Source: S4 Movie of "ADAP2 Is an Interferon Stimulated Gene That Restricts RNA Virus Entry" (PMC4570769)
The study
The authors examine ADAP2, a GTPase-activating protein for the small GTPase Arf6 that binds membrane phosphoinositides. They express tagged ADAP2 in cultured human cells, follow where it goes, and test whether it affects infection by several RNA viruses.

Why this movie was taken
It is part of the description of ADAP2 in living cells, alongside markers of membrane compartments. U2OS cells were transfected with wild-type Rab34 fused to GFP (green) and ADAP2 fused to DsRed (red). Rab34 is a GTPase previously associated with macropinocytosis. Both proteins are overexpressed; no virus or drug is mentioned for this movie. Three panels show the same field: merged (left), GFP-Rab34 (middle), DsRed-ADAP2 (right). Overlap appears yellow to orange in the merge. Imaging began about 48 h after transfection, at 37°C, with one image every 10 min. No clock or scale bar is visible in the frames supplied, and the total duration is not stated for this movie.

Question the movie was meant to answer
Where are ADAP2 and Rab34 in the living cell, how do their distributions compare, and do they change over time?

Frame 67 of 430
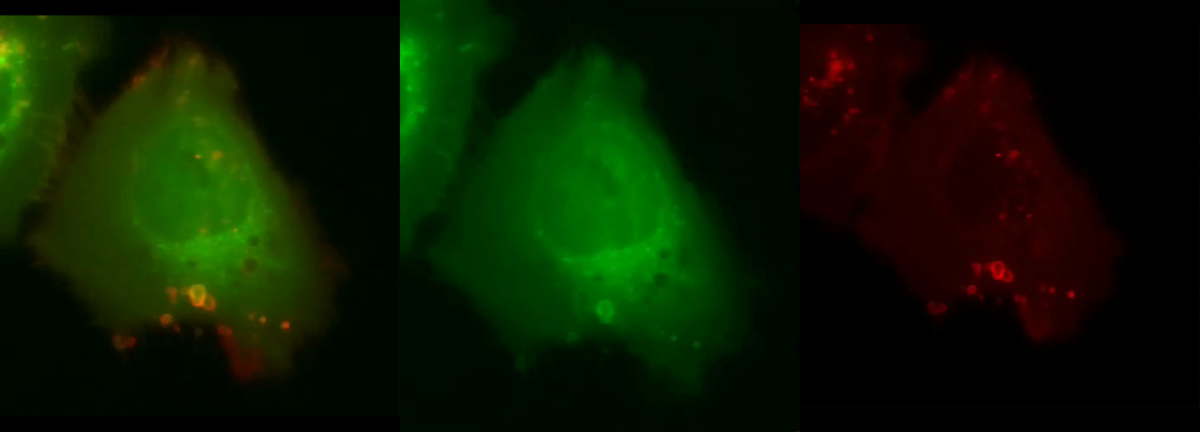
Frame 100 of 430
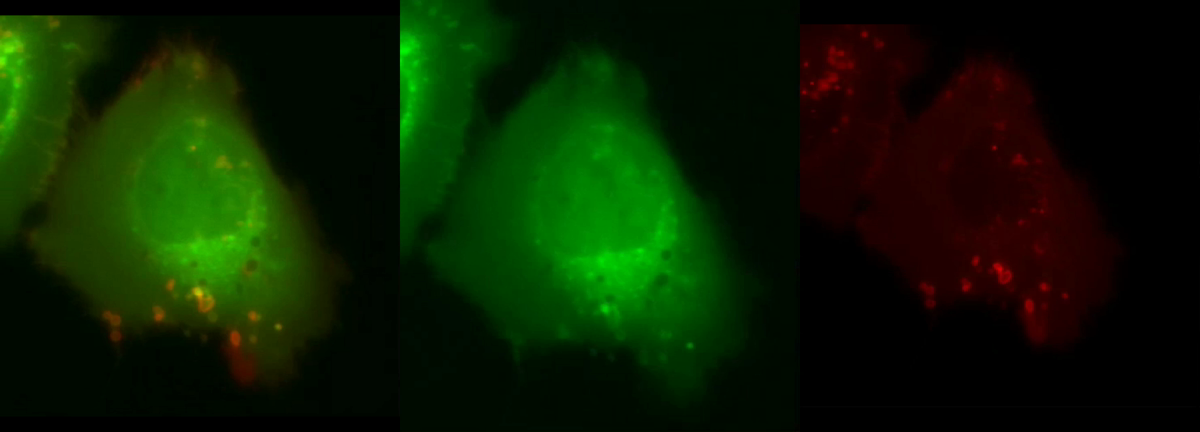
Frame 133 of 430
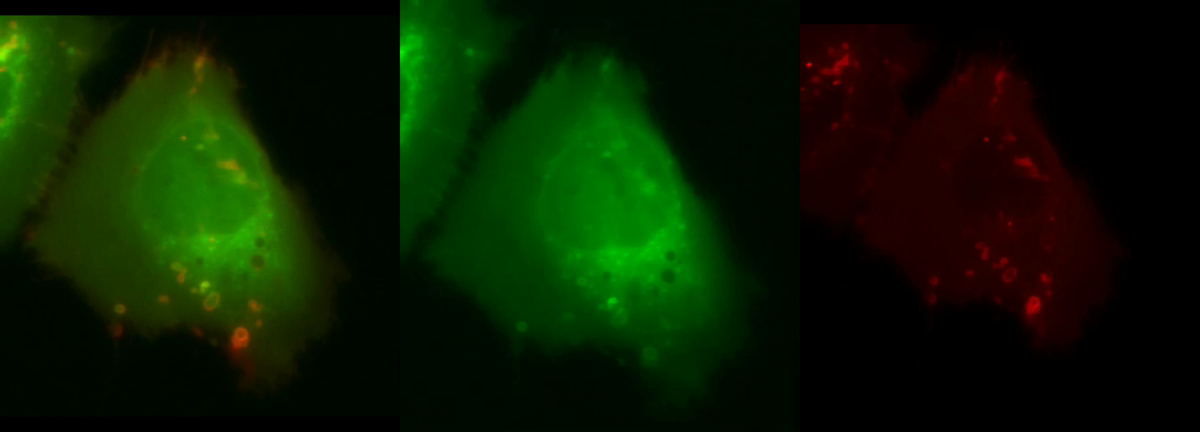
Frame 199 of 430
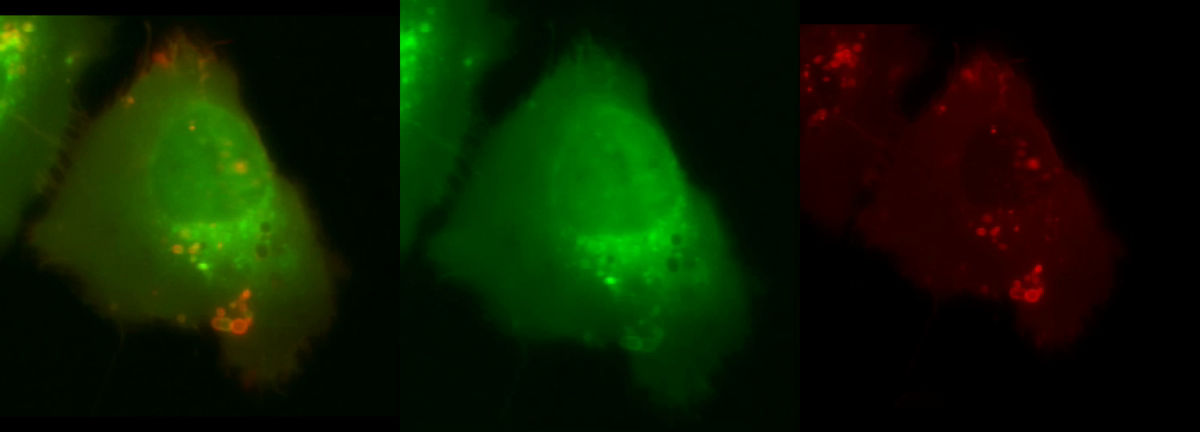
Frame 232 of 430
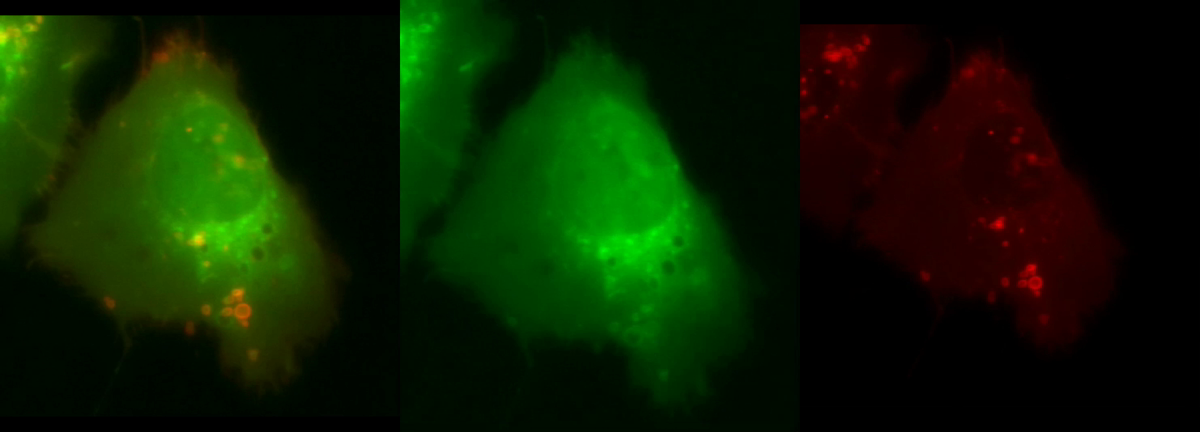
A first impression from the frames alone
Surface ADAP2 is lost as a solid ADAP2 patch and then a cluster of rings appear at the protrusion base. Frames: the protrusion is ADAP2-rich and Rab34-poor through about frame 123. A single ADAP2 ring sits at its base at 133-160, a solid ragged ADAP2 mass at 172-184 and adjoining hollow rings at 199-221, while the protrusion beyond falls to cytosolic level. Inference: ADAP2-rich ruffle membrane may collapse and be internalised in bulk, making several macropinosomes from one patch. Arf6 inactivation during closure would fit ADAP2's known GAP activity, but Arf6 was not imaged. The unusual part is the solid intermediate: many vesicles seem to come from one mass instead of one cup making one vesicle. Alternatives are arrival of existing vesicles, or flattening of the protrusion. Sealing was not captured.

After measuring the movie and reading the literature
ADAP2-coated vesicles appear where a ruffle fades
In one cell, a surface patch carrying the protein ADAP2 fades while a bright ADAP2 blob, and about ten minutes later a cluster of hollow vesicles, appear at its base; the paper's own figure shows the blob and vesicles, and the evidence does not show that one patch became many vesicles.

Cells drink by raising folds of surface membrane, ruffles, that close around fluid and pinch in as large vesicles. The question was whether this cell does something odder: packing a whole ADAP2-rich ruffle into one solid lump that splits into several vesicles.

What is missing comes first. The movie has no fluid dye, depth or Arf6 signal, so sealing and mechanism cannot be tested. Its 430 frames hold 14 images. There is one event in one cell, and one image of the lump.

Within that limit the sequence is real. The protrusion carries 1.3-1.4 times the ADAP2 of nearby cytoplasm and about half the Rab34 through frame 100; its ADAP2 then falls to 1.12 and 0.79. Bright ADAP2 at its base grows from 134 to 880 pixels, peaks in the lump and resolves into rings. Registration, cytoplasmic brightness and clipping checks do not explain it.

One patch becoming many vesicles is not supported. A compact body and then a ring sit at the base before the lump. ADAP2 lost from the patch covers only 12-37% of the gain. The rings that follow differ twofold in Rab34 per ADAP2, 0.22 to 0.42, as a mixed group would.

Two measurements cut against a simple ruffle story too. From t3 to t5, ADAP2 objects elsewhere in the lower cell fall by 1234 units while the base gains 1323, so older vesicles may have gathered. From t4 to t5, when the lump appears, they fall by only 220 against a gain of 780. The lump itself is Rab34-poor, 0.13, which fits fresh ruffle membrane better than old rings.

The full sequence repeats in 0 of 4 other wild-type movies opened. Rings appear at one edge site in 2 of 4, S1 and S5, judged by eye. S3 has a near-saturated lump that becomes one ring. The one GAP-dead movie opened shows edge ADAP2 without ring clusters, matching Fig 6 and S2 Fig.

At about 70%, this is ordinary ruffle macropinocytosis, probably joined by older vesicles, caught unresolved. Mainly gathering gets about 15%.

The source paper prints the ring, lump and cluster in Fig 3D at 0', 10' and 20' and says ADAP2 vesicles internalise from ruffles. Several vesicles from one ruffle area are known from 3D imaging of macrophages. What remains new is a solid intermediate seen once and unproven.

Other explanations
1. Bulk collapse of the patch into a solid mass that splits into several macropinosomes (first reader), about 7%. For: timing; mass Rab34-poor like the patch. Against: a ring predates the mass; patch loss covers 12-37% of the gain; t6 rings differ in Rab34:ADAP2 from 0.22 to 0.42, not expected from one simultaneous split unless Rab34 is recruited at different rates; 0 of 4 repeats.

2. Mainly gathering of existing vesicles, about 15%. For: objects elsewhere in the lower cell drop by 1234 while the base gains 1323 from t3 to t5; the Rab34-rich elliptical ring of t4 (ratio 0.62) has no matching object nearby at t5, and Rab34-rich rings are in the group at t5-t6 (0.31, 0.42). Against: from t4 to t5, the step when the mass appears, the drop is 220 against a gain of 780; the core is more Rab34-poor than any ring measured at t4. This replaces my earlier dismissal, which used a narrower region.

3. Protrusion flattens or refills and ADAP2 returns to cytosol, rings unrelated, about 6%. For: tip Rab34 rises from 0.58 (t4) to 0.99 (t7) of neighbouring cytoplasm. Against: base ADAP2 rises at the same time.

4. Display or registration artefact as the whole event, about 2%. Focus or overlap may still cause the solid look.

5. Arf6 inactivation at closure: untested, Arf6 not imaged; it could accompany any of these.

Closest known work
PMC4570769 (source, opened): same event in Fig 3D and the general ruffle-to-vesicle conclusion; no patch measurement, no comment on the mass.
PMC8355319 (passages opened), nearest independent result: 'Frequently, a single ruffle area produced multiple macropinosomes', and a circular ruffle constricting to a centre where many macropinosomes formed. Same: several vesicles per ruffle area, signal concentrating at the base. Differs: macrophages, PI3K-product probe, fast 3D imaging, no ADAP2.
PMC4689489 (passages opened): macropinosomes from ruffles in fibroblasts; the passages read do not cover several per ruffle.
PMC4179697, PMC8590015, PMC5481797: abstracts only.
Left as new: only the unproven solid intermediate, n = 1 image.

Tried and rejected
Saturation in the decoded file, display rescaling and misregistration as cause: rejected. Patch-to-mass budget: no setting balanced. My first claim that relocation is insufficient: withdrawn after the wider count. My first claim that the mass carries Rab34 about as the rings do: narrowed; absolute green excess is similar but per ADAP2 it is lower (0.13 against 0.22). S3 mass as a repeat: rejected, near saturation (interior 248-251 of 255) and ends as one ring. GFP-scaled patch values go negative at t0 and from t7, so only t1-t6 are usable.

